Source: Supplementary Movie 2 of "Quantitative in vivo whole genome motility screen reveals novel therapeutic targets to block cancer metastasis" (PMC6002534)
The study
The authors use live imaging of human cancer cells growing in shell-less chicken embryos, together with an shRNA library, to ask which genes affect how tumour cells move in living tissue.

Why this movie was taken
It compares the edge (invasive front) of primary tumours made from control cells and from cells with one of three genes knocked down. Human HEp3 epidermoid carcinoma cells (green, GFP) were injected into the chorioallantoic membrane of day 10 embryos, and the tumour fronts were imaged about 5 days later. Four panels: top left, scramble (control) shRNA; top right, Kif3bsh1 (against KIF3B); bottom left, SRPK1sh1 (against SRPK1); bottom right, Nr2f1sh1 (against NR2F1). Only the cancer cells are labelled; host tissue is not marked. One frame every 15 min, 30 frames, 7 h 15 min in all; clock (h:min) at top left. Scale bar 100 µm. Image drift was corrected in the study, so shifting black margins are probably not biological.

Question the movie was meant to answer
How do the cells at the tumour edge look and move over time, and does this differ between control and each knockdown?

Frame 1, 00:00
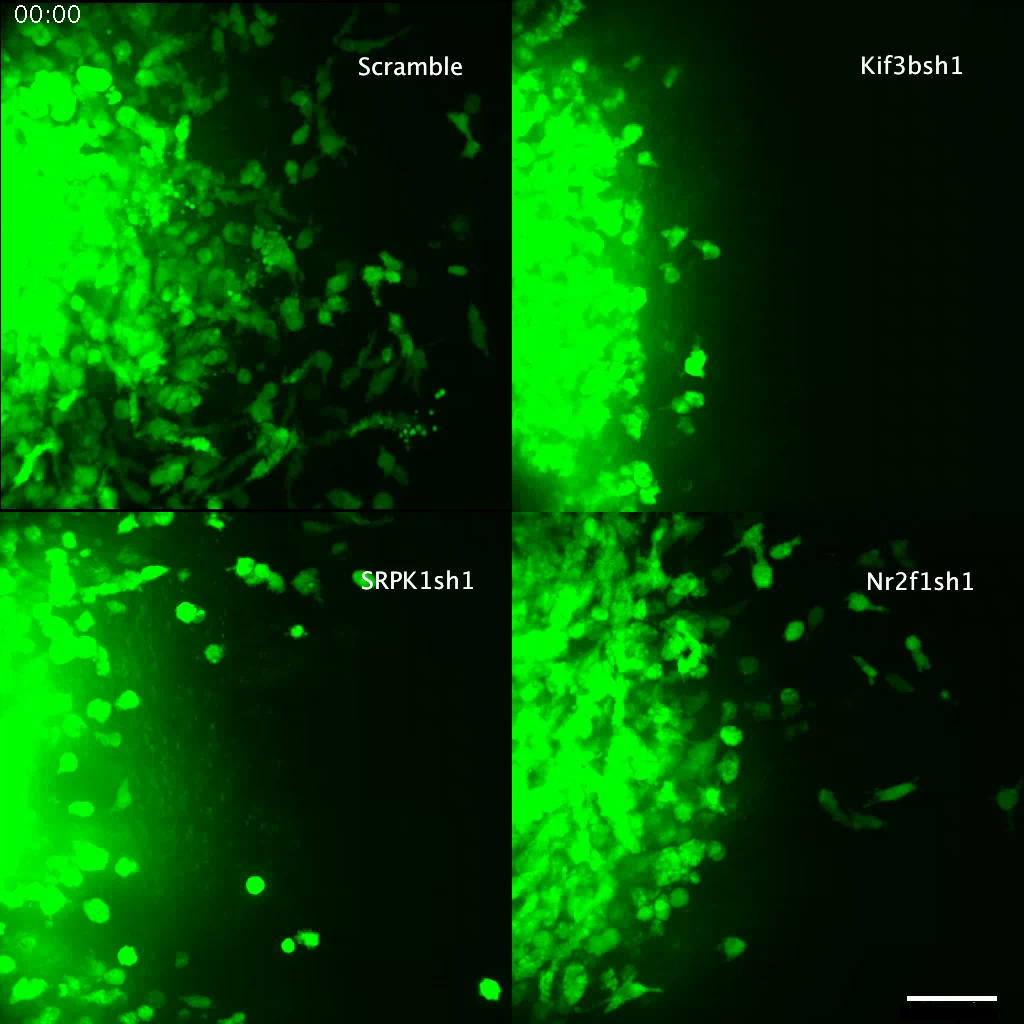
Human HEp3 carcinoma cells have been growing for about five days in the chorioallantoic membrane, a vascular, collagen-rich tissue that feeds the tumour and gives its cells something to crawl through. Invading cells typically extend actin-rich protrusions, grip matrix or vessel walls, and contract to pull the body forward, so an elongated, polarised shape hints at migration. GFP marks only the tumour cells; the dark tissue ahead is unlabelled host. The knockdowns target different levels of control: KIF3B is part of a kinesin-2 motor that carries cargo along microtubules, SRPK1 phosphorylates splicing factors, and NR2F1 is a nuclear receptor that regulates transcription.

The fronts already differ after days of growth. Control cells form a broad, loose invasion zone, with many spindle-shaped or branched cells well beyond the dense mass; small GFP-filled bodies among them are probably fragments of dying cells or shed material. KIF3B-knockdown cells remain packed behind a sharp border, with only a few short-protrusion cells within roughly 100 µm. SRPK1-knockdown cells are scattered, some far out, but most are rounded. NR2F1-knockdown cells combine a dense mass, rounded cells at its margin and a sparse group of elongated cells ahead. Whether any of these cells are moving, a single frame cannot say.

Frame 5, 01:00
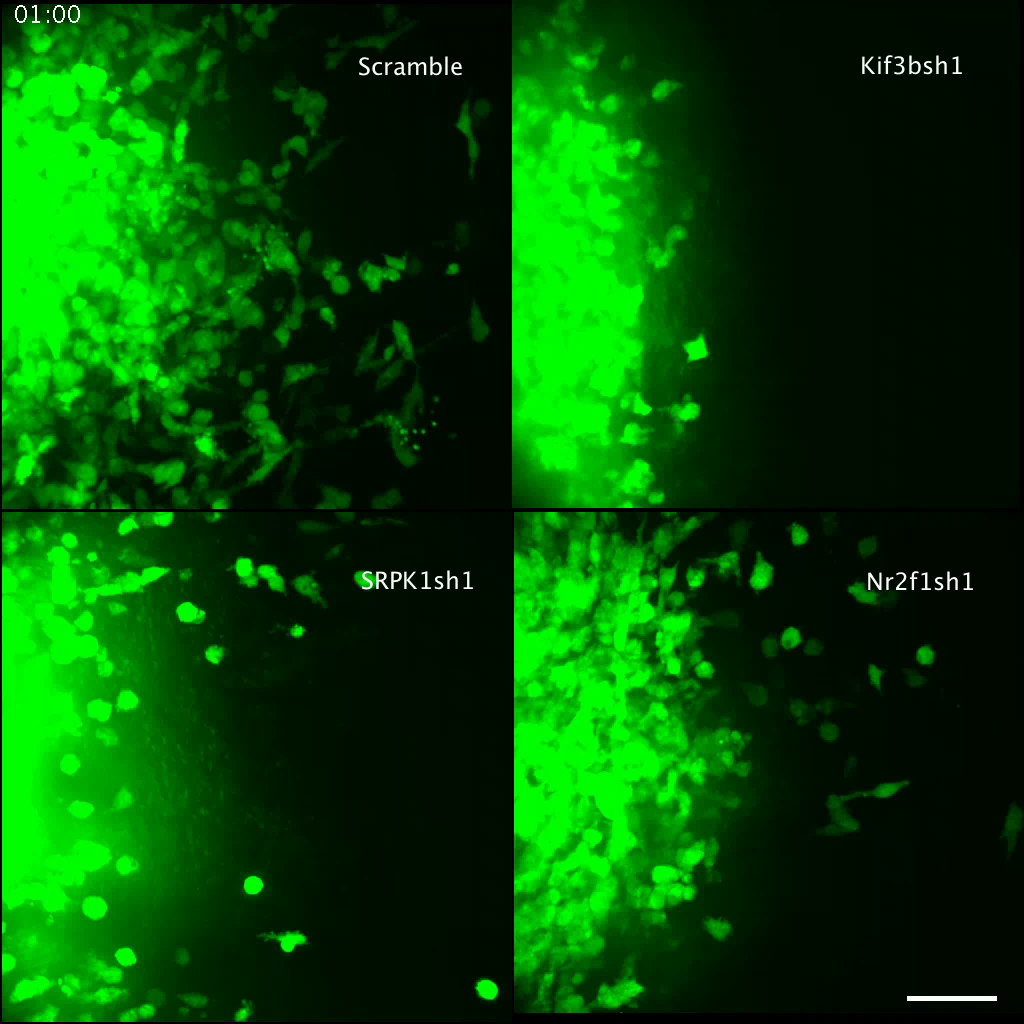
The tumour cells are remodelling their shapes faster than they are travelling, so over this hour protrusion and contraction produce little net advance at any front. Control cells remain the most dynamic: the outermost branched cell stretches into a long spindle, and others in the loose zone bend and lengthen, as expected of cells pulling on matrix. In the KIF3B knockdown, the leading bulky cell spreads into a four-cornered form almost in place, while another cell ahead of the border draws back about 30 µm toward the mass, so protrusion is not abolished. SRPK1-knockdown cells mostly stay round and fixed; one forward cell extends ragged protrusions across its neighbour, showing that this ability persists. NR2F1-knockdown cells ahead of the mass change shape nearly on the spot, some elongated ones rounding up. At that tumour's margin, a bright round cell breaks into small GFP-filled bodies within about 30 min, probably apoptosis, supporting the earlier reading of such bodies as dying-cell fragments.

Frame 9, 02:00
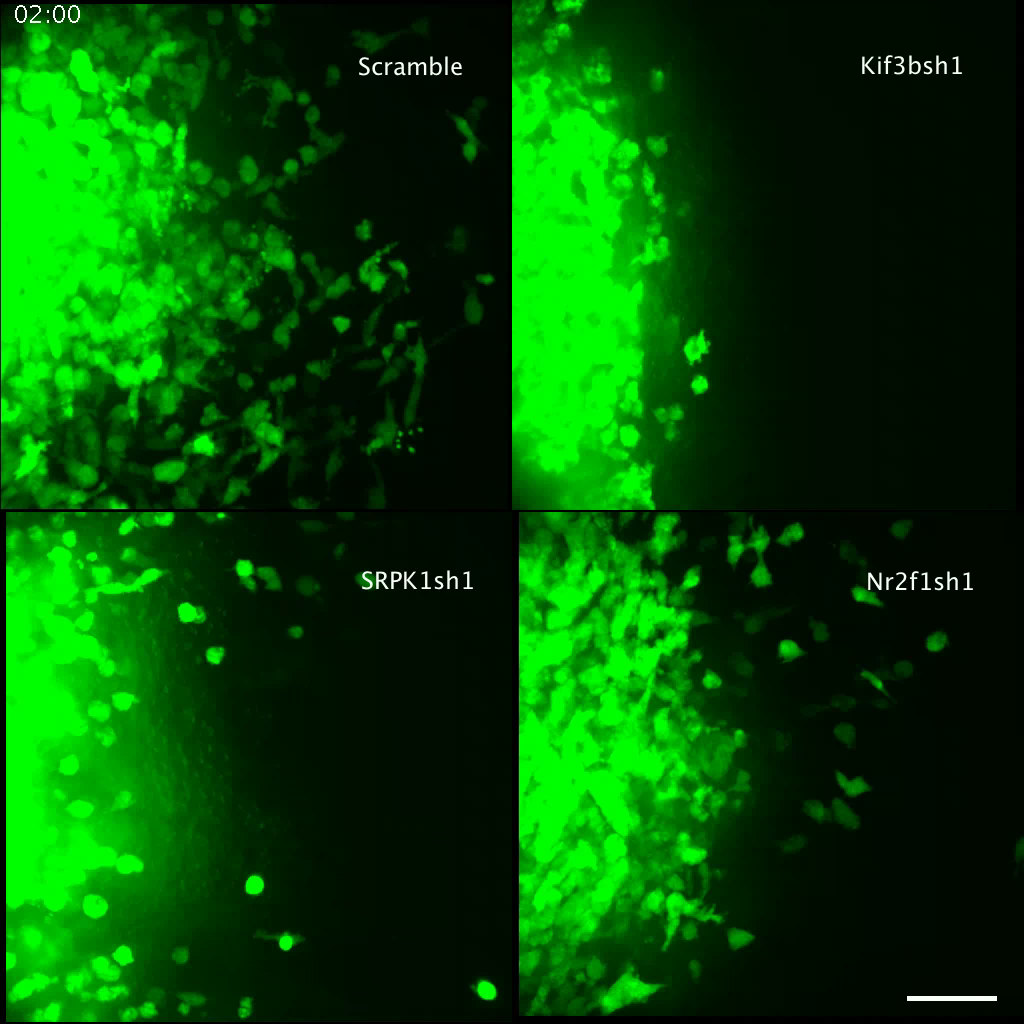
Reversible shape cycling still dominates at all four fronts, with little lasting outward advance, which probably reflects protrusions that often fail to hold or contract before the body follows. In the control zone, the outermost spindle shortens and branches while its neighbours bend and retract. A compact GFP-filled body about 20 µm long, smaller than the cells around it, shifts roughly 35 µm within 15 min without a visible protrusion, so it may be carried rather than crawl.

The leading KIF3B-knockdown cell turns from four-cornered to rounded with short spikes. The cell beneath it parts from dimmer neighbours lying between it and the mass, rounds up and shifts about 30 µm, mainly along the border: motility remains, but is only weakly directed outward. Most SRPK1-knockdown cells stay fixed, but the ragged one keeps sliding over its round neighbour toward the tumour, its process reaching about 40 µm beyond that neighbour by 01:45. It dims at 02:00 together with other cells, which suggests lost focus rather than retraction.

NR2F1-knockdown cells are livelier than the last hour suggested. The forward spindle pulls itself about 40 µm back toward the mass, along the process it had stretched to a neighbour, and ends forked; another cell stretches out, and a margin clump sends out long branches within about 30 min.

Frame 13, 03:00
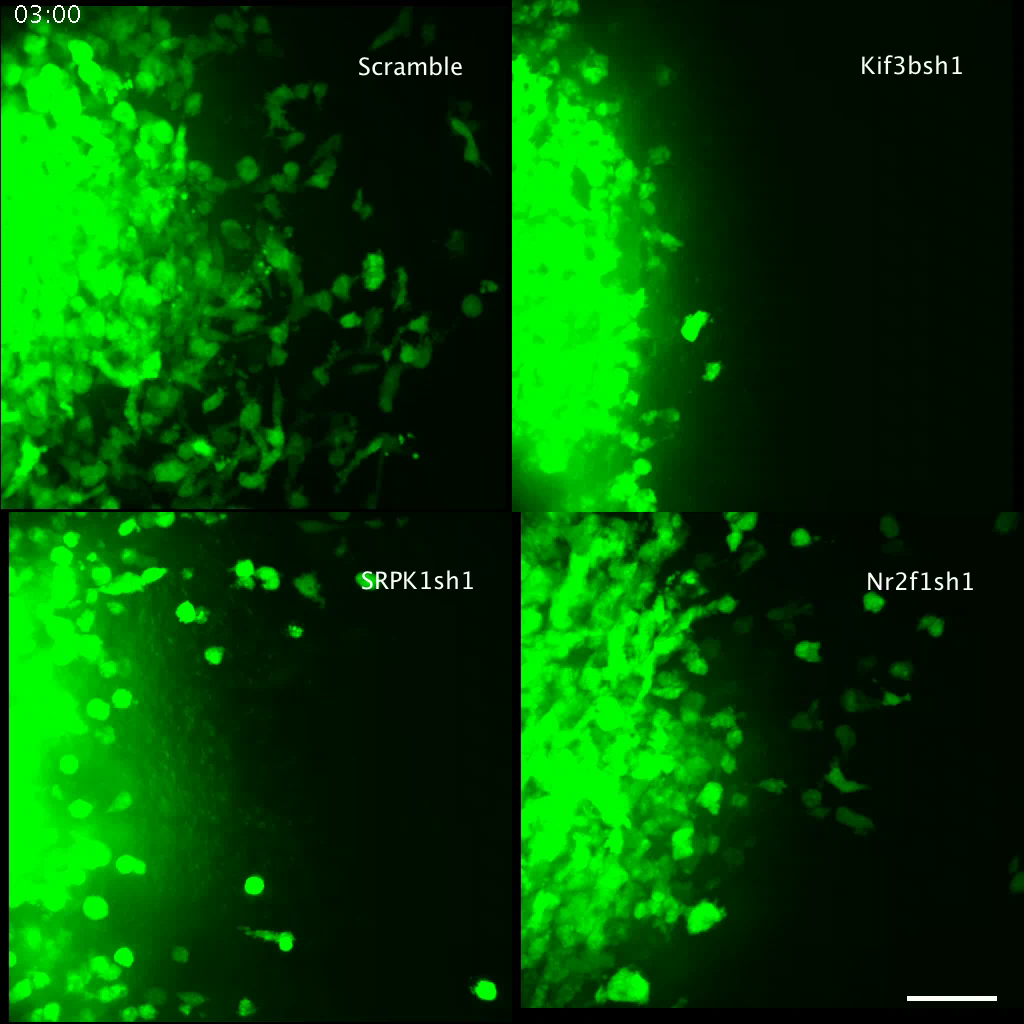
Some NR2F1-knockdown cells now turn shape change into modest travel, which qualifies the 01:00 note that they moved nearly on the spot. A dim cell leaves the margin and ends about 35 µm ahead, mostly after 02:30, and a rounder forward cell advances about 20 µm. Not every protrusion pays off: the branched margin clump pulls in by 02:30 and ends as a bulky mass. Another forward cell, a thin spindle, stays stretched until 02:45, then collapses toward its outer end within 15 min. Such abrupt shortening suggests actomyosin contraction after the rear adhesions release.

The two leading KIF3B-knockdown cells keep reshaping and slip about 20–25 µm, the larger along the border and the smaller partly outward, so they are motile but poorly directed. The ragged SRPK1-knockdown cell still slides past its fixed round neighbour toward the tumour: its leading process now reaches about 50 µm beyond that neighbour while its rear slowly draws in. The one clear traveller at this front is therefore heading inward. Control cells continue cycling, the outermost one elongating again while a nearby elongated cell rounds up.

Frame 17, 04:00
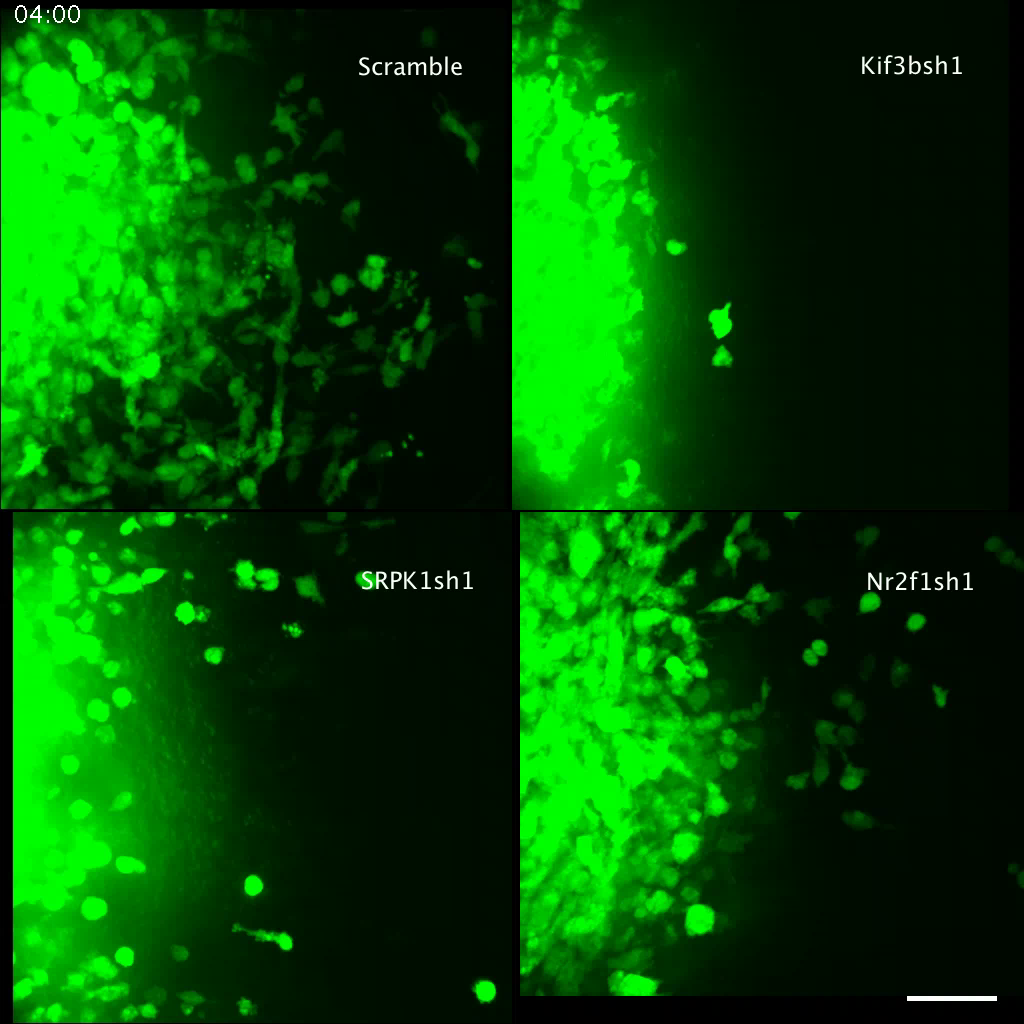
The tumour cells are now dividing and dying as well as crawling. In the control zone, the cell that rounded up last hour is two touching daughters at 03:15, which begin to stretch by 04:00. Ahead of the NR2F1-knockdown mass, another cell rounds by 03:30 and is two daughters at 04:00. Some rounded cells are therefore dividing rather than failing to migrate.

NR2F1-knockdown cells also make the fastest outward runs so far. The forward spindle that collapsed at 03:00 travels about 55 µm farther from the mass by 03:45 as a compact cell, roughly 70 µm/h, and the dim cell that left the margin gains another 25 µm.

The leading KIF3B-knockdown cell gains about 25–30 µm outward, switching from spiky to smooth and round, then to a new protrusion. This softens my view that it only slides along the border, yet the mass still releases almost no followers.

Control cells line up in a strand over 200 µm long, roughly parallel to the front. A vessel or matrix tract could guide it, although control HEp3 cells have been reported to invade along collagen bundles perpendicular to the front (PMC6551637). An elongated control cell farther out breaks into small bodies between 03:15 and 03:45, and one forward SRPK1-knockdown cell has become granular; both suggest apoptosis. Other SRPK1-knockdown cells barely move.

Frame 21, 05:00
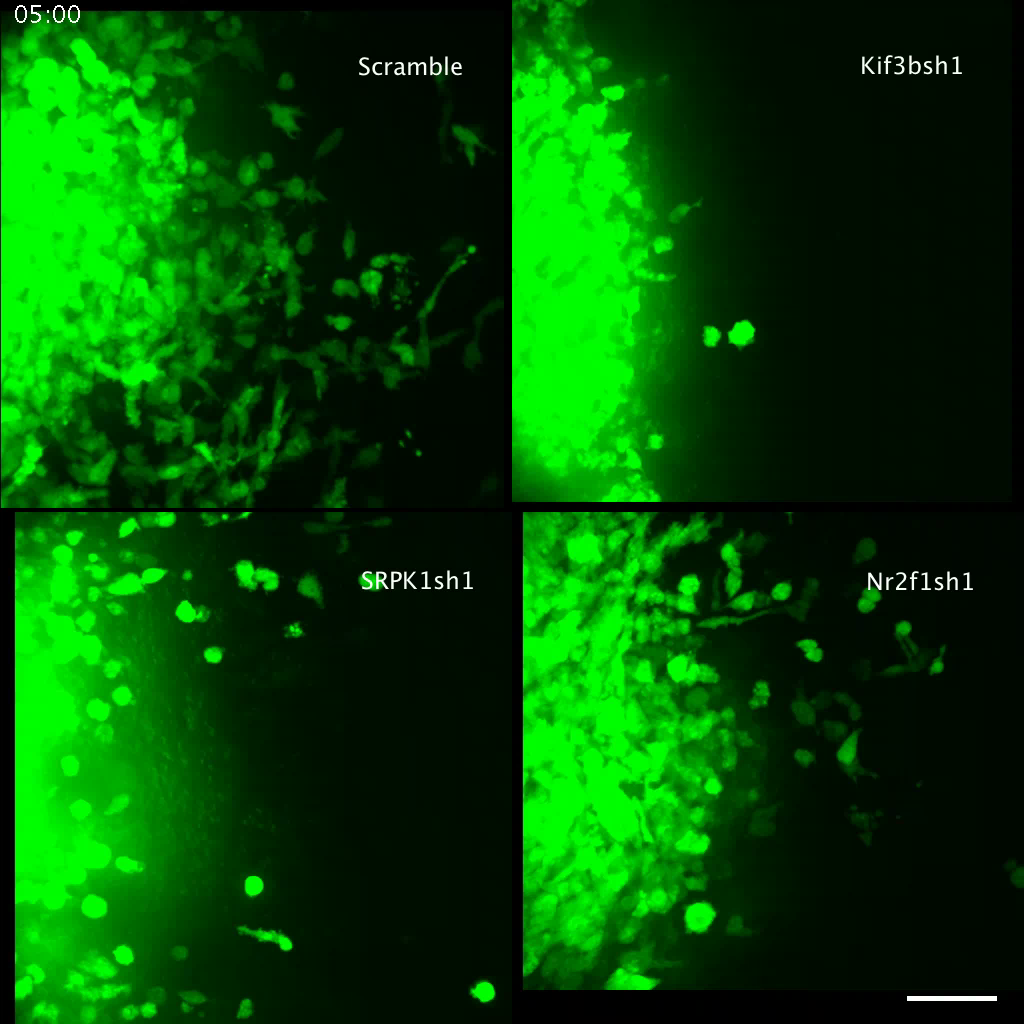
Control cells now make a long outward extension while part of their collective alignment comes apart. A bright cell in the outer zone sends out a thin process from about 04:15, roughly 50 µm long at 04:45 and 80 µm at 05:00, its tip reaching a small GFP-filled body that was already there. The earlier strand breaks in its middle by 04:30, where one cell turns outward, while its upper and lower parts keep their alignment. Whatever guides the strand does not hold these cells together.

The two leading KIF3B-knockdown cells press together, overlap by 04:30, then separate with the larger one about 25 µm farther out and the smaller one nearer the mass. They may be pushing off each other. A few border cells also show slender protrusions, so the border is not inert, though no cell clearly joins the leaders.

An NR2F1-knockdown cell sends a process about 100 µm out from the margin over 45 min, and forward cells branch toward each other. The mitotic daughters stay together. One dim elongated forward cell breaks into scattered bodies between 04:15 and 04:30, probably apoptosis. A nearby spindle contracts and turns lumpy but stays in one piece, so blebbing contraction is as likely as death.

SRPK1-knockdown cells scarcely change; the ragged one has nearly stopped, its process held out toward the tumour.

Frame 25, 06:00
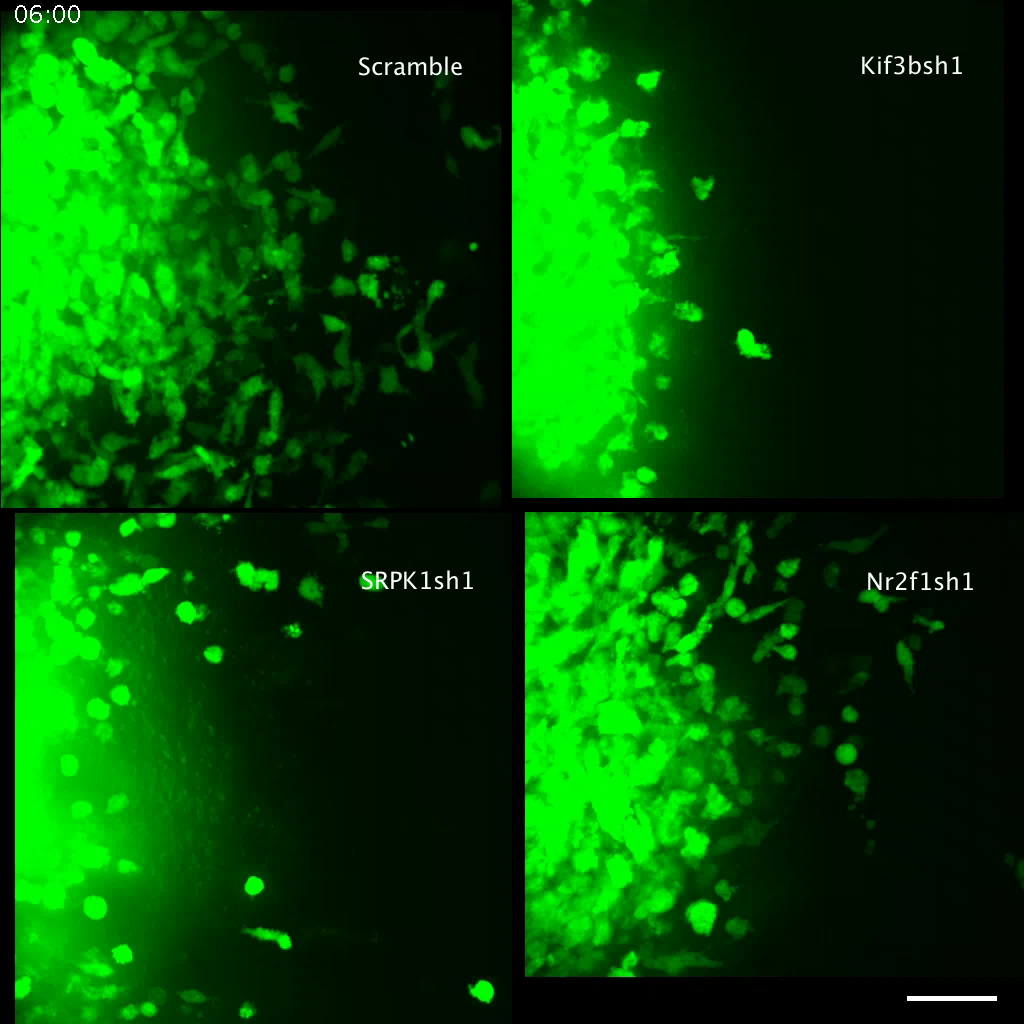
KIF3B-knockdown cells show their clearest detachment so far. A dim border cell pulls free and shifts about 40 µm, a little more than half of it outward, ending as a compact, lobed body. The larger leader stretches a blunt protrusion outward from 05:30 and gains another 10–15 µm, its third successive hour of outward progress, while its smaller companion backs about 35 µm obliquely toward the mass. Another border cell holds out a thin straight process, at least 40 µm long from 05:45. These cells can crawl and extend, but few leave the border. More rounded border cells appear from 05:45, though a focus shift could contribute.

The long control process does move its cell: by 05:30 the body has slid about 45 µm out along it from its 04:00 position and become club-shaped, while the tip pulls back. The small GFP-filled body left beyond the tip was there beforehand, so it was not shed by this retraction.

The NR2F1-knockdown cell with the long process frees its rear from the margin and moves about 35 µm outward as a shorter spindle. The lumpy cell of 05:00 stretches out again by 05:15, so it had contracted rather than died. A bulky margin cell elongates from 05:45 and meets other cells in an outward-slanting file, suggesting shared matrix or contact guidance. Two cells, one forward and one near the margin, are smooth and round by 05:45, possibly entering mitosis.

SRPK1-knockdown cells remain almost stationary.

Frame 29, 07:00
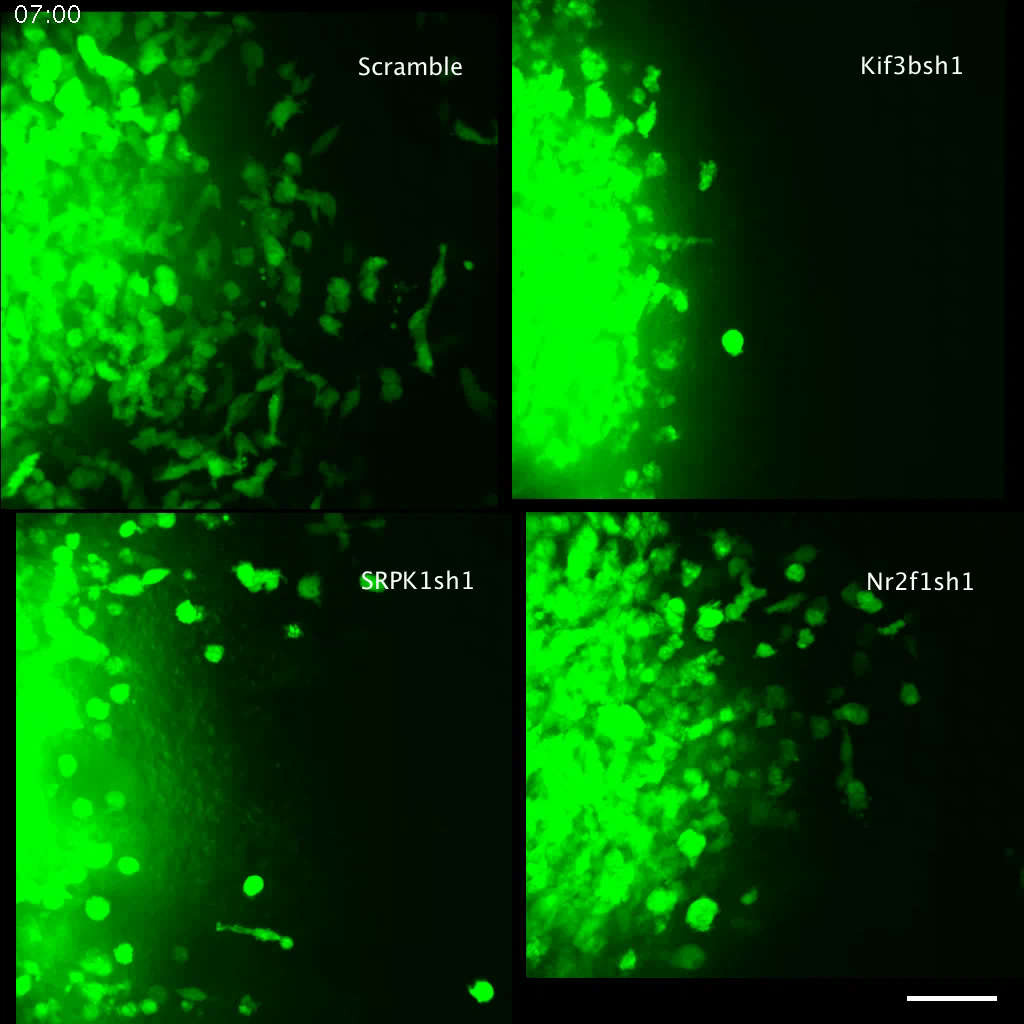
Divisions now mark two fronts. At 06:15 both rounded NR2F1-knockdown cells, the one ahead of the mass and the one near its margin, are pairs of equal, touching round daughters, so their rounding was mitotic; the forward pair elongates by 06:45. In the outer control zone, a cell rounds by 06:30 and is two daughters at 07:00.

The larger KIF3B-knockdown leader gives up some of its gains: it withdraws its blunt protrusion and is smooth and round by 06:45, its body about 20 µm closer to the mass. Retraction or mitotic rounding could both explain this. Its companion returns to the border, while the detached cell lengthens and slides along it. The border cell with the thin straight process keeps it out throughout and lengthens it to about 60 µm, so protrusions here can last over an hour. Some border cells fade at 06:45 and reappear at 07:00, so focus probably did contribute to their earlier apparent emergence.

Control cells regain extension: two overlapping cells in the outer zone form a spindle-like column roughly 145 µm long. The NR2F1-knockdown cell that left the margin runs another 30 µm or so outward by 06:30, then shortens; the outward file breaks up by 06:45, and a forward spindle rounds while shifting about 35 µm along the front.

The ragged SRPK1-knockdown cell lengthens about 30 µm farther toward the tumour; its body follows only slightly and the round neighbour stays fixed.

